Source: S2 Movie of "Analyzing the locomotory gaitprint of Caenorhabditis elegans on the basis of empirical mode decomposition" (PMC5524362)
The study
The authors film single C. elegans swimming in liquid, trace the body centreline, turn its curvature over time into a 2D map, and develop an image-analysis method that compares the gait of a worm with a database for a known strain.

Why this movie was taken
It belongs to a demonstration in which worms of one strain, wild-type N2, are kept in two different media: pure Dulbecco's Modified Eagle's Medium (DMEM), or DMEM mixed with Caco-2 cancer cells. Printed labels name the condition: the first frame reads "N2 in DMEM", the last "N2 in DMEM with Caco-2", so the two clips appear to follow one another. Images are greyscale transmitted light, with no fluorescent marker. In the paper's general set-up, young adults are filmed singly in chambers 2 mm wide and 91 µm high, with a 4× phase-contrast objective, at 100 frames per second for 2.5 s; whether this applies exactly here is not stated. The movie is not played in real time; no clock or scale bar is known.

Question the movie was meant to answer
How do wild-type worms move in each of the two media, and does their swimming differ between them?

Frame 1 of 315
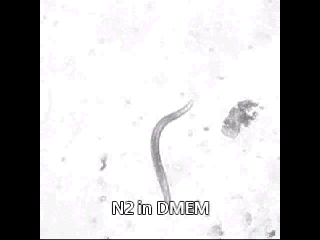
A wild-type N2 worm lies in DMEM, a nutrient-rich mammalian cell culture medium, with its body held in one main bend. From other work, four longitudinal bands of body-wall muscle bend a worm like this dorsoventrally. Cholinergic motor neurons contract one side while GABAergic neurons relax the other, and stretch-sensitive feedback helps pass each bend along the body. The pressurised body and elastic cuticle resist the bending. In thin liquids the worm typically makes fast, long-wavelength C-shaped beats at about 2 per second, and greater mechanical load slows the beat and shortens the wave. Pure DMEM therefore gives the baseline, and adding Caco-2 cells will test whether obstacles, drag or chemical cues change the gait.

Here the strongest curvature sits between mid-body and the visible tapered end, while the rest is nearly straight or bends weakly the other way. Muscle on the concave side is probably shortened, although a still cannot separate active contraction from recoil. The darker mid-body is consistent with the granule-filled intestine and gonad. The paler end could be the pharyngeal region or the tail, so I can't yet assign head or direction. The ragged clump nearby is unidentified and, given the label, shouldn't be assumed to be Caco-2 cells; the worm is not touching it.

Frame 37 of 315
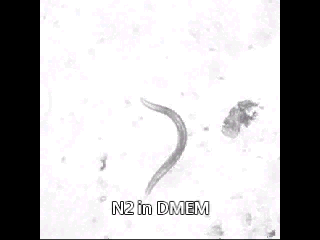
The worm completes nearly half a swimming beat, sending a new bend from its paler end along the body. The starting bend slides toward the far end and fades as the paler end swings over and curves the opposite way. Mid-interval, both bends coexist as a shallow S. The new one then deepens into a mid-body C, roughly mirroring the first posture, while the paler tip already begins to curl back.

This ordered travel argues against simple recoil and supports muscle activity switching sides in sequence. In other work, B-type cholinergic neurons sense bending of the segment ahead and pass it backward during forward swimming (PMC5780042). The paler end is therefore probably the head, although a reversal would send waves from the tail.

The mirror posture is not quite reached in 36 frames, so a full beat probably takes 80–90 frames. The movie regularly shows one picture twice in every three frames, so a 90-frame beat would hold about 60 separate pictures. At 100 pictures per second, if that holds here and none were dropped, that is about 1.7 beats per second. The worm advances little, and the clump stays put, untouched.

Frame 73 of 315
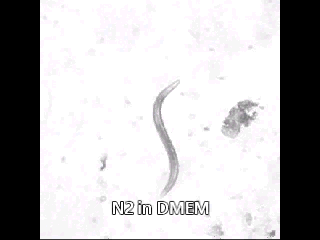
The worm sends its next bend backward, switching contraction to the opposite side at the paler end while the mid-body C moves rearward. The old bend travels from near mid-body to about three-quarters of body length and becomes shallower. Meanwhile, the paler end swings across and a fresh opposite bend grows behind it, leaving an S. Body-wall muscle on opposite sides is therefore probably active in the two halves at once, with proprioceptive coupling keeping them in sequence.

The paler end looks more like the head: its clear stretch meets the darker body fairly abruptly, as a pharynx would meet a granular intestine.

The bend has not yet reached the mirror of the frame-37 posture, so these 36 frames cover about 0.4 of a beat, in line with a full beat of about 90 frames. The bends imply a wavelength of about one body length or slightly more. In other work, worms in low-viscosity fluid make waves longer than the body, and load shortens them (PMC4277086), so this wave is rather short; drag from nearby chamber walls could contribute. The worm advances about one-twentieth of its length toward the paler end.

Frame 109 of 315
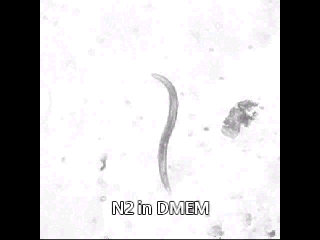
The worm again covers about 0.4 of a beat: its body-wall muscles probably switch sides in sequence from the paler end backward, bringing it close to the mirror image of its starting S. The old rear bend runs off the far tip as the front bend moves to mid-body, briefly leaving one broad C. The paler tip then curls the other way and starts the next bend.

The paler tip lingers near the end of its swing, then sweeps across quickly. In other work, worm heads bend slowly and straighten fast, which a model explains by a muscle switch when sensed bending reaches a threshold (PMC8560089); this fits, though a smooth oscillation also slows at its turning points.

The worm now repeats postures seen earlier in the clip, and frame 98 matches frame 9, so a full beat takes about 90 frames. The worm shifts perhaps one-twentieth of its length toward the paler end, opposite to the wave, as drag-based thrust predicts. That end leads; its clear, pharynx-like region still makes it probably the head.

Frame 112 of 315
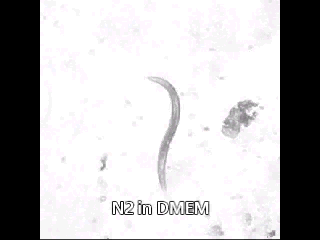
The worm is still building its front bend, as the muscle on the concave side behind the paler, probable head end most likely keeps shortening. In these three frames the tip swings steadily further toward that side, by about 4% of body length, and the bend deepens. The opposite rear bend slips slightly toward the far end, whose tip straightens, so the wave keeps travelling backward. The rear unbending could be elastic recoil of the cuticle, contraction of the opposing muscle, or both; body shape alone can't separate them.

Both ends move to one side while the trunk around mid-body bulges to the other. A body this small has almost no inertia in a watery medium, so sideways drag forces must nearly cancel at every instant, and this counter-movement fits that balance. The interval is only about one-thirtieth of the 90-frame beat, too short to refine the rhythm or show net advance.

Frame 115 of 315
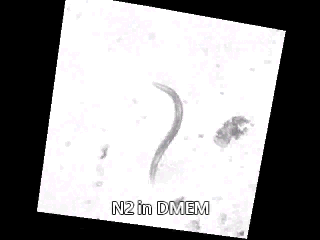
The worm continues the same bending phase in DMEM, probably by still shortening the concave-side muscle behind its head end. Measured against the surrounding particles, the head tip shifts about 2% of body length and the tail tip about 4% further toward that side, while mid-body moves about 2% the other way. This continues the counter-movement seen in the last interval, as expected for a body whose sideways drag forces must nearly balance. The boundary between the two bends also slips about 4% toward the tail, so the wave is still travelling.

The worm has not turned or shortened: the clump and particles rotate and shrink with it, so that change belongs to the picture, an edit between clips. Heading, speed and body length must therefore be judged against the particles. If the DMEM clip is ending, the baseline is only about one and a third beats, from one worm, with little net advance, so any comparison with the Caco-2 mixture must be cautious.

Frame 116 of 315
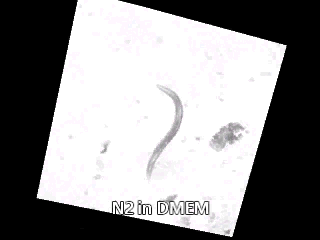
The worm shows no resolvable change in posture across this single frame: its front bend, opposite rear bend and S shape stay the same relative to the clump and nearby particles. Those landmarks rotate and shrink with the worm by nearly the same amount, as in the last interval, so its apparent turning and shortening still belong to the picture transition.

This is no pause in swimming. The movie has repeated one picture in every three frames since it began, and this frame falls where the next repeat is due, so the worm is most likely shown twice at the same instant. Even a new picture would cover only a few degrees of the 90-frame cycle. The front concave-side muscle is therefore probably still in the same contraction phase.

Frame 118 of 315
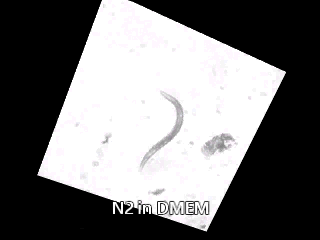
The worm carries its beat onward in DMEM, with its front bend, opposite rear bend and head-end curl all kept but moving. Relative to the particles, the head tip swings about 2% of body length further toward its concave side, so muscle there is probably still shortening. The tail tip moves about 2% the same way while mid-body moves about 2% the other way, the counter-movement expected when sideways drag must nearly balance.

The boundary between the two bends slips about 3% of body length toward the tail, so the wave keeps travelling backward at about the pace seen before the picture began to turn. The clump and particles account for the worm's apparent turning and shortening, and the picture also skews, because its edges turn by different amounts. Allowing for that skew leaves the worm's own bending, not a held picture.

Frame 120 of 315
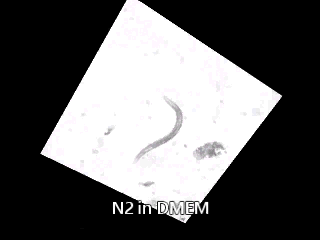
The worm advances the same phase of its beat in DMEM, with its front bend and opposite rear bend both kept, so no new muscle switch is visible. Once the shared picture distortion is allowed for, the head tip lies about 1% of body length further toward its concave side and mid-body about 1% further the other way. Each shift alone is near the measurement limit, but both match the direction of the last intervals, so muscle on the concave side behind the head is probably still shortening.

The boundary between the bends slips only about 1% toward the tail. That small step need not mean slowing, because one of the two frames falls where a repeated picture is due, leaving one new view of the worm.

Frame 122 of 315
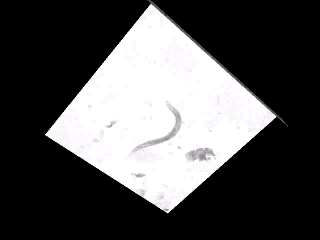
The worm keeps swimming in DMEM: its S is steadily becoming a C as the front bend moves back and the rear bend is pushed toward the tail. Allowing for the picture's distortion, the head tip moves about 2% of body length, still toward its concave side and slightly tailward, while the tail tip is drawn in by 1–2%.

The travelling wave is clearest over a longer stretch. From frame 116 to here, the boundary between the two bends slips from about 61% to 68% of body length behind the head. A 90-frame beat with a wavelength slightly longer than the body predicts about 8% in those six frames, so the worm is neither pausing nor held by the edit. The bends therefore continue to be passed backward, probably by muscles switching sides in sequence, and these frames can count toward the swimming rhythm.

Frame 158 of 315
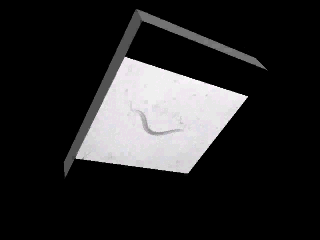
The DMEM worm finishes this half-stroke as its picture turns away. By about frame 134 the front bend has moved to mid-body, the rear bend has run off the tail, and the body forms one broad C. The head tip lingers, shifting only about 3% of body length while the tail is drawn in by 7–8%, and it begins to curl the opposite way, so muscle behind the head has probably started to switch sides. This repeats the posture of frame 44, 90 frames earlier, and confirms the beat. Foreshortening then hides the worm.

The next clip brings in a worm in another field, without the earlier clump. It is presumably the Caco-2 condition, though no label is readable yet. This worm is also swimming: around frame 152 its trunk is hooked into one strong bend, and the end nearest a faint thread then swings by about one-seventh of body length and starts an opposite bend behind it. New bends start there, so that end is tentatively the head, and the thread is more likely debris than a tail. Specks lie near the body, but none is identifiable as a Caco-2 cell. The posture difference across the cut is not a response to the medium.

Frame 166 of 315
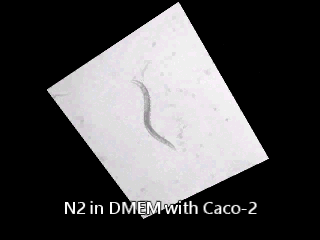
The Caco-2 worm sweeps its thread-side end across and settles into an S. Allowing for the turning picture, the tip swings by about one-eighth of body length past the near end of the thread, and the new bend behind it grows, so muscle on that concave side is probably shortening. The older trunk bend opens slightly, and the boundary between the two bends moves about one-tenth of body length away from the swinging end. The label now confirms the condition.

This wave travels away from the thread end, which supports calling that end the head. The trunk bend looks shallower partly because the worm really unbends and partly because the picture faces us more squarely. The thread stays in place as the tip passes and lies apart from it, so it is debris, not a tail; passing it neither stalls the worm nor triggers a visible reversal. Some specks, about a third to half the body's width, could be Caco-2 cells or small clumps, but the DMEM field had particles too. None visibly presses on the worm.

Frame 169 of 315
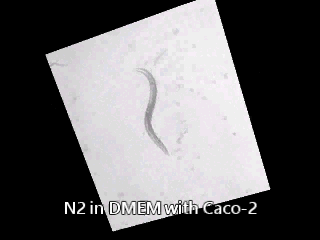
The Caco-2 worm keeps its S and continues to deepen the bend behind the end nearest the thread, where muscle on the concave side is probably still shortening. Measured against the specks and thread, the tip swings about 6% of body length further toward that side, while mid-body shifts 1–2% the opposite way, as balanced sideways drag would give. The boundary between the two bends slips from about 41% to 45% of body length from the swinging end, so the wave keeps travelling.

The pace resembles the DMEM worm's at frames 109–112, so the worm is swimming while the picture turns. The tip is faint and becomes clearer as the picture enlarges, but the moving bend boundary does not depend on seeing the tip. The thread keeps its place among the specks as the tip moves away from it. No cell visibly blocks the worm.

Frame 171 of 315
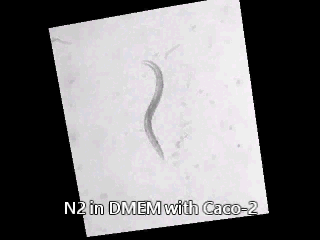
The Caco-2 worm holds its S with no new muscle switch, moving only slightly in these two frames. Measured against nearby specks and allowing for the turning picture, the tip lies about 2% of body length further toward its concave side, while the trunk bends and far tip keep their places to within about 1%.

This small step need not be a pause: this clip also repeats one picture in every three frames, and one of these two is due as a repeat, so only one new view of the worm is added. Muscle behind the curled end is therefore probably still shortening.

The opposite bends imply a wavelength of roughly one body length, as in the DMEM worm's S. This gives no sign that the Caco-2 mixture shortens the wave, but one static posture can't show beat rate or bending range. No speck visibly presses on the worm.

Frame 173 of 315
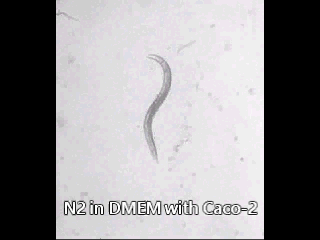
The Caco-2 worm deepens its front curl while keeping the same S, so muscle on the concave side behind the curled end is probably still shortening. The tip moves about 4% of body length further toward that side and about 3% tailward, while mid-body shifts about 2% the opposite way. The boundary between the two bends slips slightly toward the far tip, which stays in register with its specks. The picture is now upright and flat, so later frames should be an easier test of the gait.

The clearer view strengthens the choice of head and tail. The curled end has a pale stretch of roughly one-seventh of body length, ending at a faint line across the body. That length would suit an adult pharynx meeting the intestine, while the opposite end narrows to a fine, tail-like point. The curled end is therefore probably the head, in keeping with the bends that have been starting there.

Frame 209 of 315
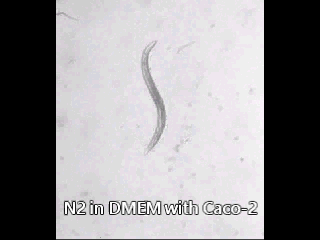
The Caco-2 worm swims on, with its body-wall muscles probably switching sides in sequence from the curled end backward. The old rear bend runs off the fine point as the front bend moves to mid-body, leaving one broad hook that brings head and tail to within about 0.65 of a body length. The curled end lingers there and begins bending the other way, then sweeps across quickly, bringing the body to nearly the mirror image of its starting S.

Backward wave travel and an advance of about 6% of body length toward the curled end strongly support calling that end the head, as its pharynx-like pale stretch suggested.

This is just short of a half-beat in 36 frames, so a full beat may take 75–80 frames, shorter than the DMEM worm's 90. The hook is also deeper than the DMEM worm's C, whose ends stayed about 0.73 of a body length apart. Wavelength is again a little over one body length. No speck visibly obstructs it, but half a beat from one worm cannot show that the cells cause the difference.

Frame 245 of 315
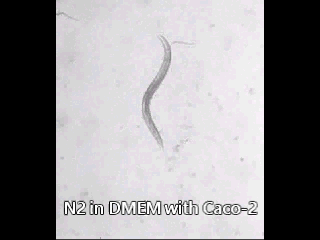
The Caco-2 worm makes its next half-beat, with its body-wall muscles probably switching sides again from the head backward. It first deepens the front bend into a hook as the old rear bend leaves the tail. The head lingers around frames 221–227, curls the opposite way, then sweeps across quickly, as in the DMEM worm.

This brings the body close to a mirror of the previous S in 36 frames, although the head has not yet curled as far as it had at frame 173. A full beat therefore takes somewhat more than 72 frames, still fewer than the DMEM worm's 90. The worm again advances about one-twentieth of body length, head leading.

The head tip meets the near end of the loose thread at about frame 230 and carries it along, so the thread pivots during the sweep. The thread can therefore move, and meeting it neither stalls the head nor triggers a visible reversal; the pull of fluid beside the head may add to the push. The tail passes close to specks without visible hindrance. About one beat cannot separate an effect of the cells from a difference between two worms.

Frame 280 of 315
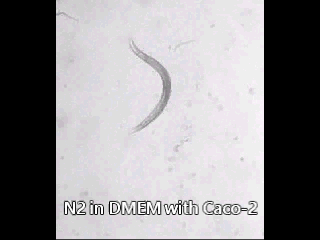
The Caco-2 worm starts another half-beat but hasn't quite finished it. Its body-wall muscles are probably switching sides from the head backward again. The old rear bend runs off the tail as the front bend deepens into a hook and moves to mid-body. From frames 263 to 274 the head tip shifts only about 5% of body length while the tail keeps swinging. The tip then curls the opposite way and moves about one-seventh of body length in six frames. Once the head has passed, the thread swings back toward its earlier angle.

After 35 frames the worm is still a broad C with a weak counter-bend behind the head, not the mirror S. The beat itself is not late: frames 251, 263 and 281–282 would repeat the postures of 173, 186 and 203 about 78 frames on, and the first two already do. The longer half-beat instead reflects lopsided bending, with the neck spending more of each cycle bent toward this side than the other. Such a bias can't be attributed to the cells. No visible speck blocks the worm.

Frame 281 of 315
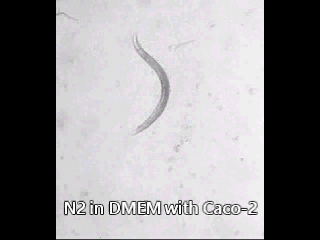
The Caco-2 worm is now in the fast head sweep of this half-beat, with the muscle on the new concave side behind its head probably shortening while the opposite side lets go. Against specks that stay put, the head tip swings about 4–5% of body length in this single frame. The previous six frames contain two repeated pictures, so the head's average step between new pictures was already about 4%; the sweep is fast but not clearly speeding up. The counter-bend behind the head deepens, and the main C opens slightly as its peak slips tailward. Elastic recoil of the cuticle may help to open it.

The tail tip moves the same way by about 3%, while mid-body shifts roughly 1% the opposite way, which again fits balanced sideways drag. The posture is close to that of frame 203, one 78-frame beat earlier, so the S is forming on schedule, and no speck appears to obstruct it.

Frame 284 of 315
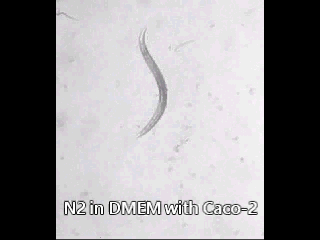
The Caco-2 worm carries the head sweep through and reaches a recognisable S, with muscle behind the head probably still shortening on the new concave side. The head tip swings by about 10% of body length in three frames, and the anterior counter-bend deepens. Meanwhile the old bend opens and its peak slips tailward by about 5%, close to what a 78-frame beat with a wave slightly longer than the body would give. The ends move apart as this C unbends, through muscle switching, elastic recoil or both.

The tail also shifts by 4–5% toward the head's side while mid-body moves about 2% the other way, supporting balanced sideways drag. One of the three frames repeats the one before, so these shifts come in two steps, the last being the larger.

The S arrives about 39 frames after its mirror image, although its front bend is still developing. A half-beat of about 39 frames is what a 78-frame beat predicts, so this gives no evidence that the cells slow the worm, and no speck visibly catches it.

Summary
The worms swim by alternating contraction of body-wall muscle on opposite sides. From other work, cholinergic neurons excite one side, GABAergic neurons relax the other, and B-type motor neurons sense bending and pass it backward (PMC5780042). None of these cells is visible; only the resulting bends are.

In DMEM (frames 1 to about 134), the worm sends bends from its probable head backward, alternating C and S shapes. Its postures recur every 90 frames, and it advances about 12–14% of body length per beat, head leading. The pictures tumble in an edited transition between about frames 114 and 172. Measured against nearby particles, both worms keep swimming through it, until foreshortening hides the first and before it hides the second.

With Caco-2 cells (from about frame 150 to 285), another worm makes similar waves. Its postures recur every 78 frames and it advances about 11% of body length per beat. It brushes a loose thread without stopping or visibly reversing. After frame 285 only the label remains.

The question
The movie answers this partly. It shows clearly how each worm moves: bends travel from head to tail in both media, with wavelengths a little over one body length (roughly 1.2 in DMEM, 1.3 with Caco-2, too close to separate). The two worms do differ. The Caco-2 worm beats in 78 frames against 90, about 13% less time, and bends about 20% more strongly, its ends closing to 0.63 of a body length against 0.73. Both clips show one repeated picture in every three frames, so the beat comparison holds if both were filmed and slowed alike, which is not stated. There is no sign that the cells slow or block the worm. But each medium has one worm and less than two beats, so individual variation could explain the whole difference. Caco-2 cells were never identified with certainty, and uncertain playback speed prevents a true beat rate.

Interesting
First, the Caco-2 worm beats faster and more deeply, whereas added mechanical load would be expected to slow the beat and shorten the wave (PMC4277086). Individual differences, age, arousal or a chemical cue from the cells could explain it. I am fairly sure of the measurement and very unsure of the cause. Filming the same worms in both media, and in DMEM conditioned by cells but free of them, would test this.

Second, the head lingers at the end of each swing, then sweeps quickly (DMEM, frames 79–106; Caco-2, frames 221–245 and 263–284). Regular repeated pictures cannot create this. It fits work in which the active muscle switches when sensed bending reaches a threshold (PMC8560089). I am confident of the pattern, less of the cause. Brief optogenetic inhibition of head muscle at different phases would test whether the rhythm resets in these media.

Third, the Caco-2 worm's head meets a loose thread and pivots it (about frames 227–246) without a visible reversal, and the thread swings back afterward. Swimming may suppress touch avoidance, or the contact may be too light. My confidence is low. Controlled touch during swimming, with calcium imaging of touch neurons, would separate these.

